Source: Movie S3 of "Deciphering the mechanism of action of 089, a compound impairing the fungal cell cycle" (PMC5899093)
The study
The authors investigate how 089, a small bicyclic molecule dissolved in DMSO, acts on fungi, using budding yeast genetics and expression profiling, then tests on pathogenic fungi including Aspergillus fumigatus.

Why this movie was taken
It is one of four independent replicates (S1-S4) of 089-treated A. fumigatus; S5-S8 are the DMSO controls. Strain A1160 expresses GFP-labelled histone H1 (H1-sGFP, green), intended to mark nuclei; here green is overlaid on a grey image of the cells. Conidia (spores) were grown in Sabouraud medium for 6 h at 37 °C so they could germinate, then given 0.4 mM 089. The paper describes 089 particles as autofluorescent, but nothing is labelled in the frames. Single panel, no clock or scale bar. Timing is uncertain: the supplement says one image per hour for 6 h, a figure legend says every 10 min starting 90 min after treatment. The file has 10 frames, about 6 distinct.

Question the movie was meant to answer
With 089 present, what happens over time to the growth and shape of the germinated cells and to the number of their nuclei?

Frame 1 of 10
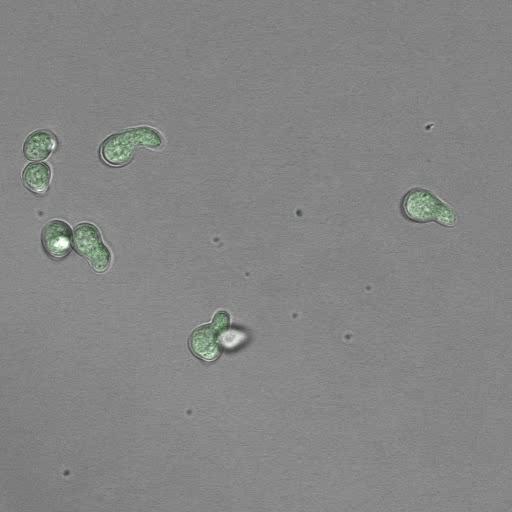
These are *Aspergillus fumigatus* conidia caught as they turn into hyphae. A dormant spore takes up water and swells evenly, then polarises: in filamentous fungi generally, actin and microtubules deliver secretory vesicles to one site, where new membrane and wall are added under turgor and push out a germ tube. Nuclei meanwhile divide without the cell separating, so a healthy germling soon holds several. The experiment asks whether 089 interferes with this tip extension, with nuclear division, or with both.

After 6 h of growth and some uncertain time in the compound, the population is at early, uneven germination. Four cells have each sent out one short, blunt germ tube, no longer than about one spore body, while three remain swollen and rounded with no clear tube. Outlines are smooth and the cytoplasm fills the cells, so nothing here indicates lysis.

H1-sGFP has lost its nuclear pattern: the signal is grainy and spread through spore body and tube, so nuclei cannot be counted. In the paper's DMSO movies the same strain shows several compact, bright nuclei per germling, about seven or eight in some, from the first image. The loss therefore goes with treatment and was already present here. Histone may have left the nuclei, or their GFP may have faded below autofluorescence or 089's own light. The intense body in one rounded spore, and the refractile particle against one germling, may be 089 aggregates, but neither is identified. One frame cannot show whether growth has stopped.

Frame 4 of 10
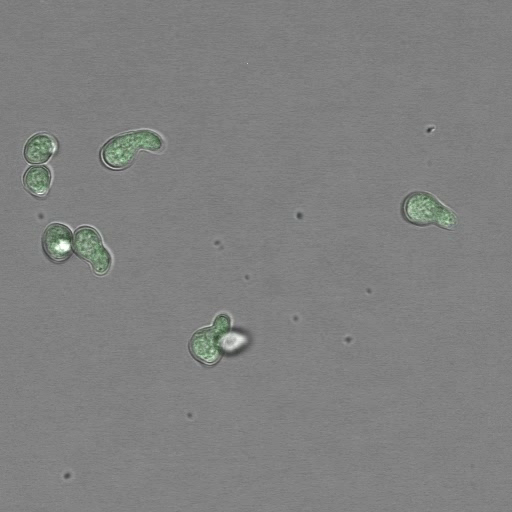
The germlings have not measurably grown: each of the four germ tubes keeps the length, width and curvature it had, with the tip fixed relative to its spore body to within a few hundredths of a spore width, and the three rounded spores have neither swollen further nor put out a tube. The whole field, debris included, shifts together, so that movement is drift. Both polarised tip extension and uniform swelling have stalled.

The interval remains uncertain, but the DMSO movies give a yardstick: over the same number of images, two well-placed control tubes lengthen by about one and a half spore widths or more. The stall is therefore real at this sampling and goes with 089.

The cytoplasm is held too. The granules inside spore bodies and tubes keep almost exactly the same arrangement, whereas the contents of growing control spores rearrange from image to image. Motor-driven transport, and even slow mixing of the contents, seem to have stopped, so the tips may simply no longer be supplied. Loss of energy or cell death would explain this more readily than a fault confined to the tip, but that is inference.

Smooth outlines and filled cytoplasm argue against bursting. H1-sGFP stays diffuse, so nuclear division cannot be judged. The intense body also persists in its spore.

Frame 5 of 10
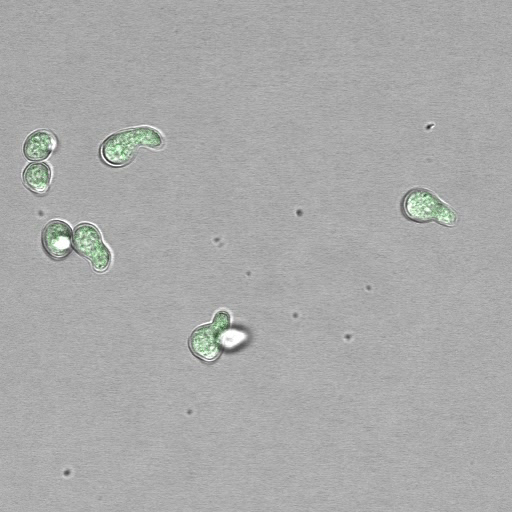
The germlings still show no growth: all four germ tubes keep their length, blunt tip and curvature, and the three rounded spores neither enlarge nor polarise. Continued lack of change makes a sustained stall more likely than a brief pause, since germ tube extension normally continues once polarity is set; two DMSO control tubes gain roughly half a spore width or more per image on average. The granules inside the cells also remain where they were, so neither the surface nor the contents of the cells is visibly moving.

The grain over the cells looks stronger, but the transmitted-light background brightened by about a quarter while the H1-sGFP signal itself rose by less than a tenth, so this is not evidence of more histone or of chromatin condensing. No compact nuclei emerge from the grain, and their number remains unreadable.

The intense body in the rounded spore brightened with the grey image, as did the particle beside the germling, so both probably owe much of their contrast to refraction rather than histone. The body could also lie on the spore rather than inside it. Walls remain smooth and continuous, with no sign of lysis.

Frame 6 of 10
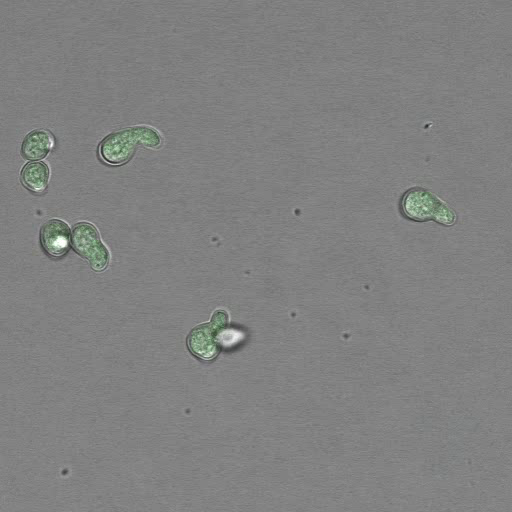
The germlings remain stalled: all four germ tubes keep their length and blunt, curved shape, and none of the rounded spores swells or polarises, while cells and debris drift together. The hold is shared by spores before polarity and germlings after it, and the granules inside both stay in place. That fits a general failure, such as loss of energy or cell death, better than a fault confined to the tip machinery. In budding yeast, depleting energy sharply reduces organelle movement, and blocking actin or microtubules alone does so much less [PMC4850707]. Whether 089 acts this way here is inference, and the interval is still uncertain.

The grain over the cells has dimmed along with the empty background, so the stronger grain in the last frame was an imaging change, not a histone response. The H1-sGFP signal still fills spore bodies and tubes without resolving into nuclei, so nuclear division stays unreadable.

The intense body in the rounded spore and the particle beside the other germling both return to the brightness they had before the flash. The body shows no more green signal than the cytoplasm around it, although it is too bright to measure fully, so nothing here sets it apart as fluorescent or identifies it as 089. The cells still look intact.

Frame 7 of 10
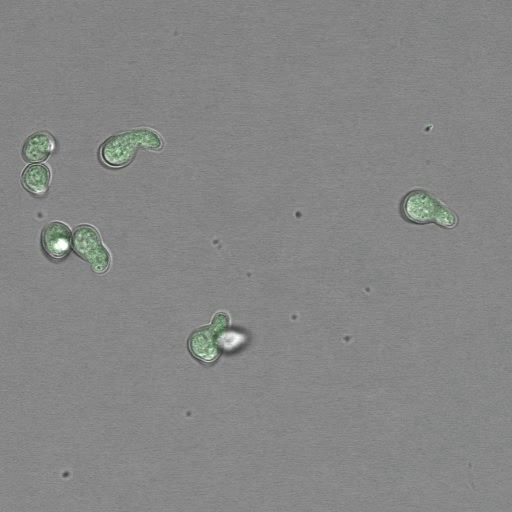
The germlings and spores did not visibly change over this interval: the four germ tubes keep their length and bends, and the three rounded spores keep their size without starting a tube. The lack of growth now spans several distinct images, over which DMSO control tubes lengthen by several spore widths, so it is a sustained hold that goes with 089, although its cause is not shown.

In the germling touching the bright spore, a small dark spot, perhaps a vacuole or granule, stays just behind the tip, as expected if the tip is not advancing. It is not alone: granules throughout the spore bodies and tubes still hold the arrangement they had at the start, with only slight changes that a small focus shift could explain. Cytoplasm that neither streams nor mixes suggests that transport has stopped, in living but inactive cells or in dead ones.

No cell shrinks or pulls visibly away from its wall, so a gross collapse of turgor looks less likely; a modest drop could go unseen behind a stiff wall. H1-sGFP still resolves no nuclei, so a block in nuclear division remains untested here.

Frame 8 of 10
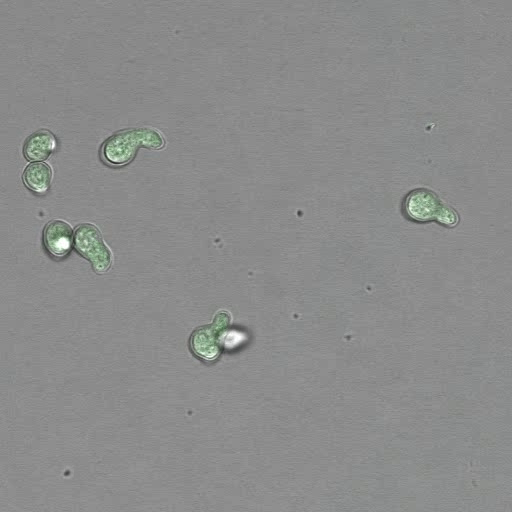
The germlings and spores again show no growth: the four germ tubes keep their length and bends, the three rounded spores stay unpolarised, and the whole field drifts together.

The way the tips are held adds something. In other work on *A. fumigatus*, spores slow to establish polarity but still growing swell far beyond normal size [PMC7711769], and hyphae whose tips are stalled mechanically or physiologically branch [PMC5261818]. Here the tubes stay narrow and none has widened, branched or been joined by a second tube. Expansion itself therefore seems halted, rather than redirected, which favours a general failure over loss of polarity or a local block at the tip, though the cause remains a guess.

The dark spot behind one tip has kept its place, and the surrounding granules remain largely recognisable; the cell edges have changed contrast, so a focus shift can account for the small differences. The cytoplasm thus still appears immobile. H1-sGFP still resolves no countable nuclei. Intact outlines again argue against lysis but do not show that the cells are alive, and a motionless interior fits arrest and death equally well.

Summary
*Aspergillus fumigatus* spores normally swell, choose a site of polarity and extend a germ tube by adding membrane and wall at the tip under turgor, while nuclei divide inside the shared cytoplasm. At frame 1, after 6 h of germination plus an uncertain time in 089, four cells have one short, blunt tube each and three remain rounded. Through the rest of the movie every cell holds that form: tubes do not measurably lengthen, widen or branch, and rounded spores do not enlarge or polarise. The granules inside the cells also keep their places, so the cytoplasm looks immobile. Movement is drift of the whole field, with a slow focus shift late on. The arrest was in place by the start, so its onset was not seen. All ten images are distinct exposures, which would span about 90 min at 10-minute sampling or 9 h at hourly sampling; the second exceeds the stated 6 h, so 10 minutes is more likely. Outlines stay intact, so there is no visible lysis, but viability is unknown. H1-sGFP signal stays diffuse and grainy, at a nearly constant level.

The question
For growth and shape, the answer is clear: seven cells show no tip extension, swelling, ballooning or bursting (frames 1–10). In two of the paper's DMSO movies, tubes gain roughly half a spore width or more per image, branch and keep extending, while three other 089 movies show the same stalled, short cells. The arrest therefore goes with 089 rather than with imaging or poor medium. For nuclear number, this movie gives no count. DMSO germlings show compact nuclei from the first image, and one rises from about eight to about fourteen between two images, so the strain can report division. In 089 the nuclear pattern itself is missing, so neither a constant number nor a block in division can be claimed.

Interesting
Rounded spores and germlings are held alike, with granules fixed in place (clearest in frames 1–7), whereas spore contents in DMSO rearrange between images. This could mean lost energy, an acidified, stiffened cytoplasm as in energy-starved yeast [PMC4850707], or death. I am fairly confident of the hold, much less of the cause. Measuring ATP and cytosolic pH, adding a viability dye, then washing out 089 would separate these and show whether arrest is reversible.

H1-sGFP signal fills the cells without compact nuclei, unlike DMSO. Histone could have left the nuclei (in *A. nidulans* H1 can pass between nuclei [PMC6095493]), or nuclear GFP could be lost, leaving autofluorescence or 089; I cannot choose. DNA staining, confocal stacks and a strain without GFP, each with and without 089, would test this.

One rounded spore carries a persistent intense body, and its neighbour has a small dark spot behind its tip, in place through frames 1–8. The body could be an 089 aggregate, inside or merely on the spore, but it shows no clear fluorescence above the cytoplasm; the spot could be a vacuole or granule. Both identities are guesses. Spectral z-stacks against 089 alone and a vacuole dye would help.

